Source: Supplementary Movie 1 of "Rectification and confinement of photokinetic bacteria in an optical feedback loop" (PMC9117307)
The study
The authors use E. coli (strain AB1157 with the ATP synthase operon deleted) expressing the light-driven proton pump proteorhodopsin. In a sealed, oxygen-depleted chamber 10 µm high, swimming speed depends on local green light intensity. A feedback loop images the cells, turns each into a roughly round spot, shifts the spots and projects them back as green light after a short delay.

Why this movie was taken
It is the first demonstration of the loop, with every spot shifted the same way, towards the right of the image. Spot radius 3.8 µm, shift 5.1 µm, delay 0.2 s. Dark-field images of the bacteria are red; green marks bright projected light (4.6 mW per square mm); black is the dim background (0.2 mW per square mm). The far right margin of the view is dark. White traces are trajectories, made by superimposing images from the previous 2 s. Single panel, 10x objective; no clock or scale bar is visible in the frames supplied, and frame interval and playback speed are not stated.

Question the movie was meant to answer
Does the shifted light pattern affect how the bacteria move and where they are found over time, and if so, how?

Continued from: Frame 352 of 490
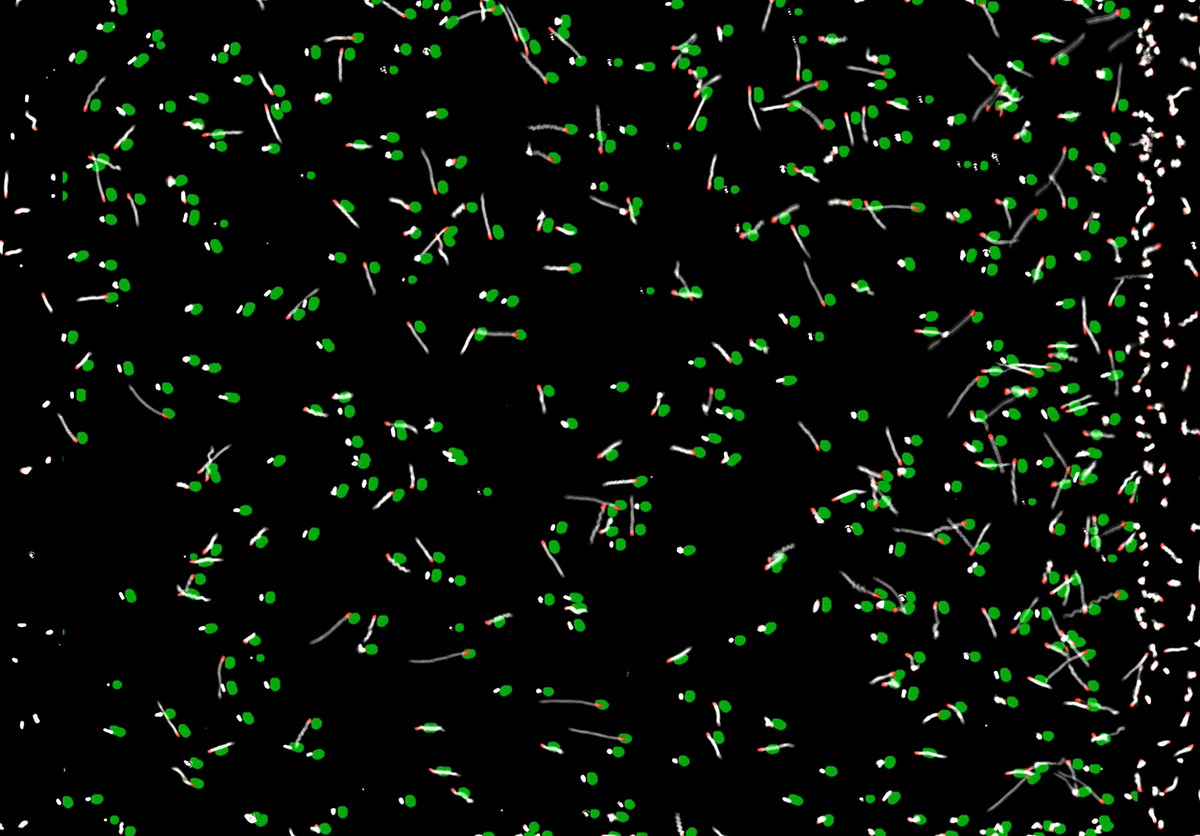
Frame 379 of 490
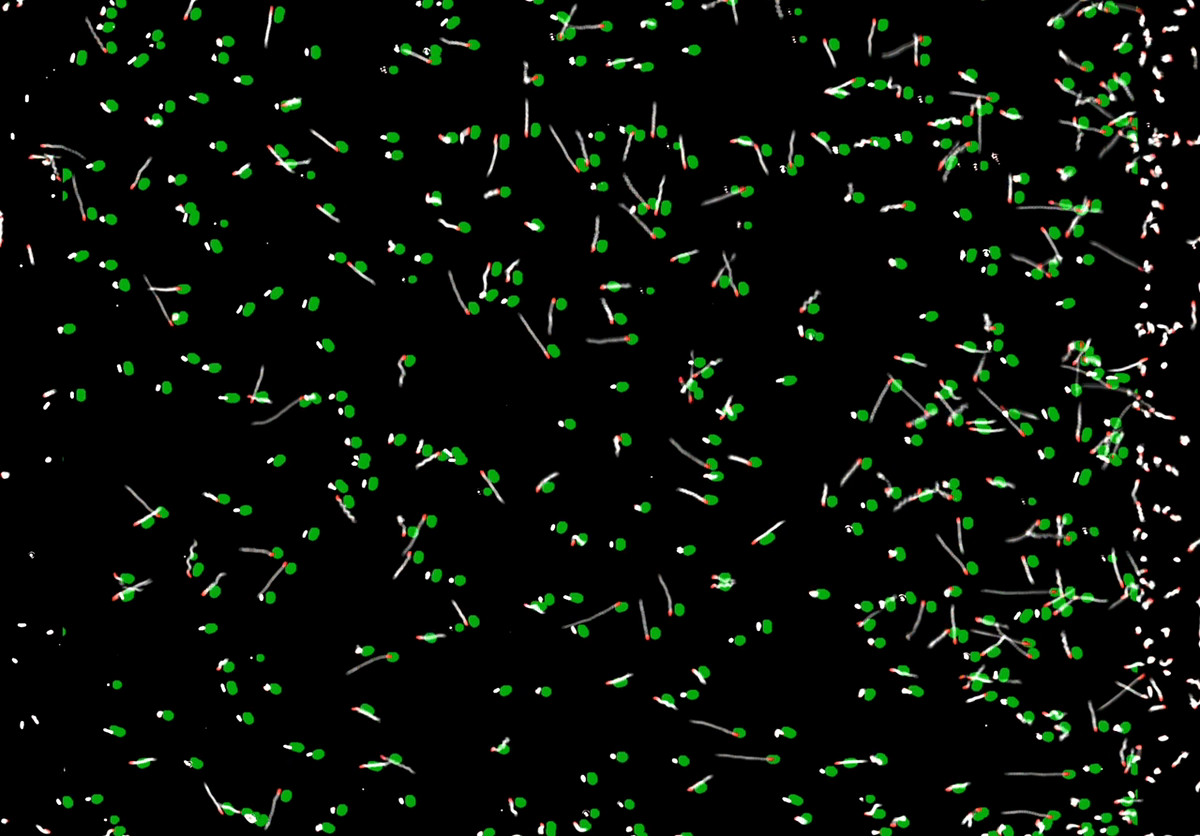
The downstream crowd is a moving population with turnover, kept in place by two opposing streams: a few fast cells heading right and slightly more, slower cells heading left. Rightward headings average about 9 to 10 µm/s and leftward ones about 7 µm/s, so the net rightward drift is close to zero. In the upper right, one runner swims almost straight rightward for more than two trace lengths with no loss of speed, consistent with steady proteorhodopsin pumping, and reaches a patch just inside the boundary. A down-right swimmer joins the mid-height crowd from upstream. That crowd has local knots whose crossing traces still suggest shared light, while a few long traces continue from it into the unlit margin.

Two runners in the lower field advance nearly side by side for over two trace lengths. On the upstream side, one swimmer curves counterclockwise from down-right to up-right while keeping its speed near 15 µm/s, again fitting tolerance for headings near rightward.

The gap right of centre persists and holds mainly slow cells. The margin remains crowded but does not gain.

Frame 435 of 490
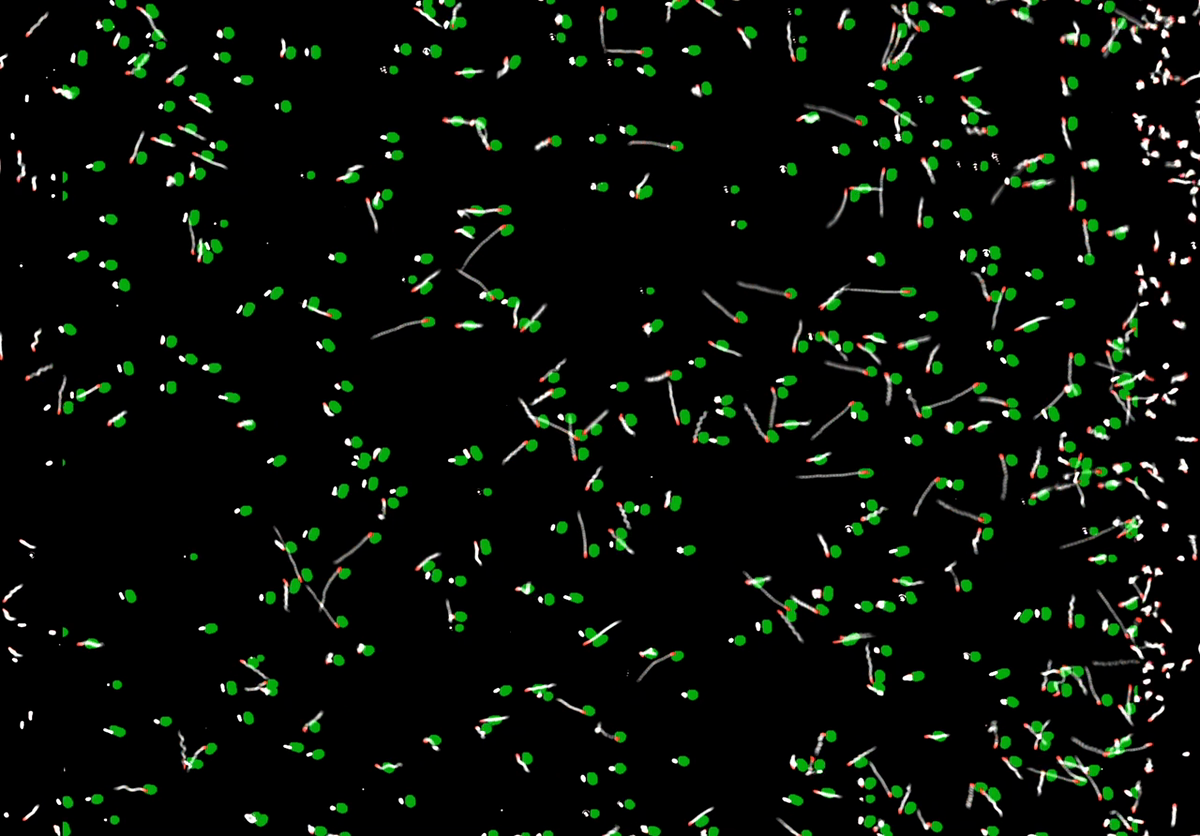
Individual cells still speed up and slow down with heading, although the swimmers as a group no longer drift measurably rightward. Two cells show the rule across this interval (roughly 11 s). One, heading steeply down-right above mid-field, turns gradually to straight rightward, and its speed climbs from about 14 to 19 µm/s, consistent with stronger proteorhodopsin pumping once it meets its spot. The other, upstream, turns counterclockwise from up-right past straight up, and its speed falls from about 12 to 9 µm/s. Since each cell is compared with itself, heading rather than cell quality probably sets these changes.

The first cell belongs to a loose group that moves from above mid-field into the stretch right of centre at mid-height, refilling the gap I noted earlier. Ahead of it, the lower and upper-right crowds thin.

Leftward swimmers now outnumber rightward ones by roughly three to two, at about 7 against 11 µm/s, so the two streams nearly cancel. The unlit margin looks fuller near the top, but its total is unchanged, so this is uneven crowding rather than net gain. Few if any swimmers enter from the left strip, and some cells now swim leftward into it.

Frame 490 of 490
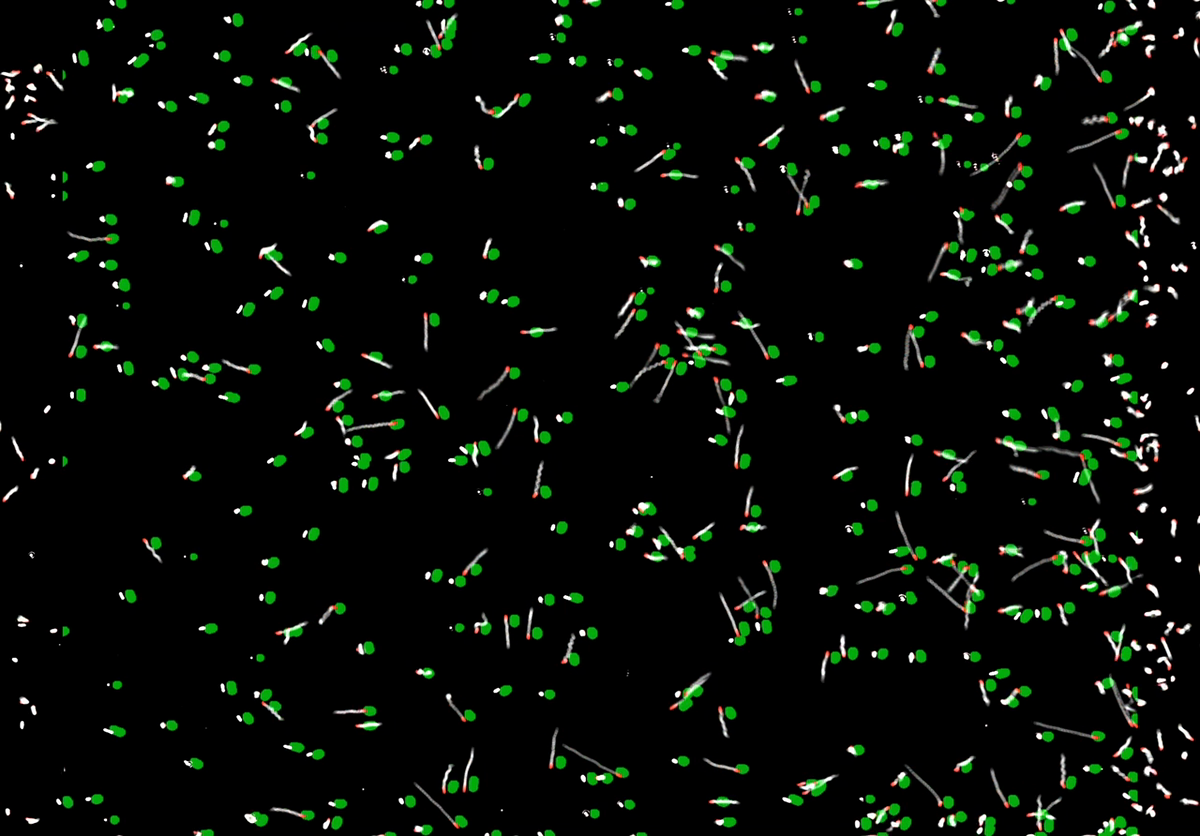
The movie ends with fast runners still moving downstream but no net transport, because slower leftward swimmers now carry as many cells back. The straight runner right of centre keeps its heading and speed for almost three trace lengths, reaching the crowd beside the right boundary, so its proteorhodopsin pumping probably stayed steady. Behind it, swimmers converge near mid-field into a tight knot with overlapping spots and crossing traces, where shared light may weaken sorting.

Leftward headings make up nearly 30% of swimming against about 17% rightward, and the mean drift is zero or slightly leftward, most clearly on the upstream side. A loose file of cells in the upper left swims leftward, each just ahead of the spot that trails it, out of the lit field. They slow and gather in the unlit left strip as their proton motive force presumably falls, so the cluster there comes largely from the lit field. Below it, one swimmer enters and gains a long trace.

The right margin has lost some cells, to about 76, yet still holds more than twice its starting number, and the upstream lit field about half of its own. Heading-dependent power therefore redistributed the population early, and the result partly persists after net flow has faded.

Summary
Proteorhodopsin converts green light into proton motive force that turns the flagellar motors. Because each cell's spot is delayed and displaced rightward, a rightward swimmer moves into its own light while other headings tend to miss it, so heading sets power. Traces persist for about 10 frames, so one frame is about 0.2 s; distances use the 5.1 µm shift of spots from stationary cells.

At the start, cells are spread across the field. By frame 32 (6 s) rightward swimmers average about 10 µm/s against 5 to 6 µm/s for other headings. By frame 122 (24 s) half of all swimming is rightward, mean drift among swimmers peaks near 5.6 µm/s, the upstream side has lost half its swimmers, and the unlit right margin has doubled from about 31 to 61 cells. It reaches about 83 by frame 197 (39 s) and then levels off near 85 to 95. Meanwhile drift fades, to about 2 µm/s by frame 257 (51 s) and close to zero from about frame 352 (70 s), as slow leftward swimmers become as common as fast rightward ones and then outnumber them. At frame 490 (98 s) the margin holds about 76.

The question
Yes. The shifted pattern makes rightward swimming faster than other headings, producing net rightward transport, upstream depletion and downstream accumulation, mainly in the first half. Of 74 cells followed through both headings, 66 swam faster rightward, so the bias acts within cells. Stationary and vertical swimmers argue against bulk flow, and turns in both directions argue against steering.

Transport and trapping are only partly separated. Proteorhodopsin cells lacking ATP synthase collect outside lit areas without feedback (PMC5823856). Here, however, the unlit left strip stays near 23 to 33 cells, so trapping alone does not explain the one-sided gain. This movie has no unshifted or reversed pattern. In a companion movie (Supplementary Movie 3), a cloud gathered by feedback spreads out when feedback is switched off.

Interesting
First, net flow stops although heading still sets speed. Crossings from the lit field into the right margin outnumber returns about sevenfold early but less than twofold at the end. I am fairly sure of this fading; a balance between few fast rightward cells and many slow leftward ones, imposed by the boundary and the loss of runners out of view, is my guess. A longer lit field, or reversing the shift late in the run, would test it.

Second, the contrast itself narrows. The rightward-to-leftward speed ratio falls from about 2.5 at frames 96 to 122 to about 1.4 at the end, as rightward swimmers slow and leftward ones quicken. The best runners may have left, or the response to light may have changed. Measuring speed under uniform bright and dim light before and after would distinguish them.

Third, shared light is real but seemingly rare. Leftward and perpendicular swimmers lying in another cell's spot move faster (leftward, about 8 to 9 against 6 to 7 µm/s), yet this was about 1% of the swimming I could follow. Merged spots hide some cases, so crowds (mid-field knot, frame 490) may contain more. Varying cell density while measuring speed against heading would test it.

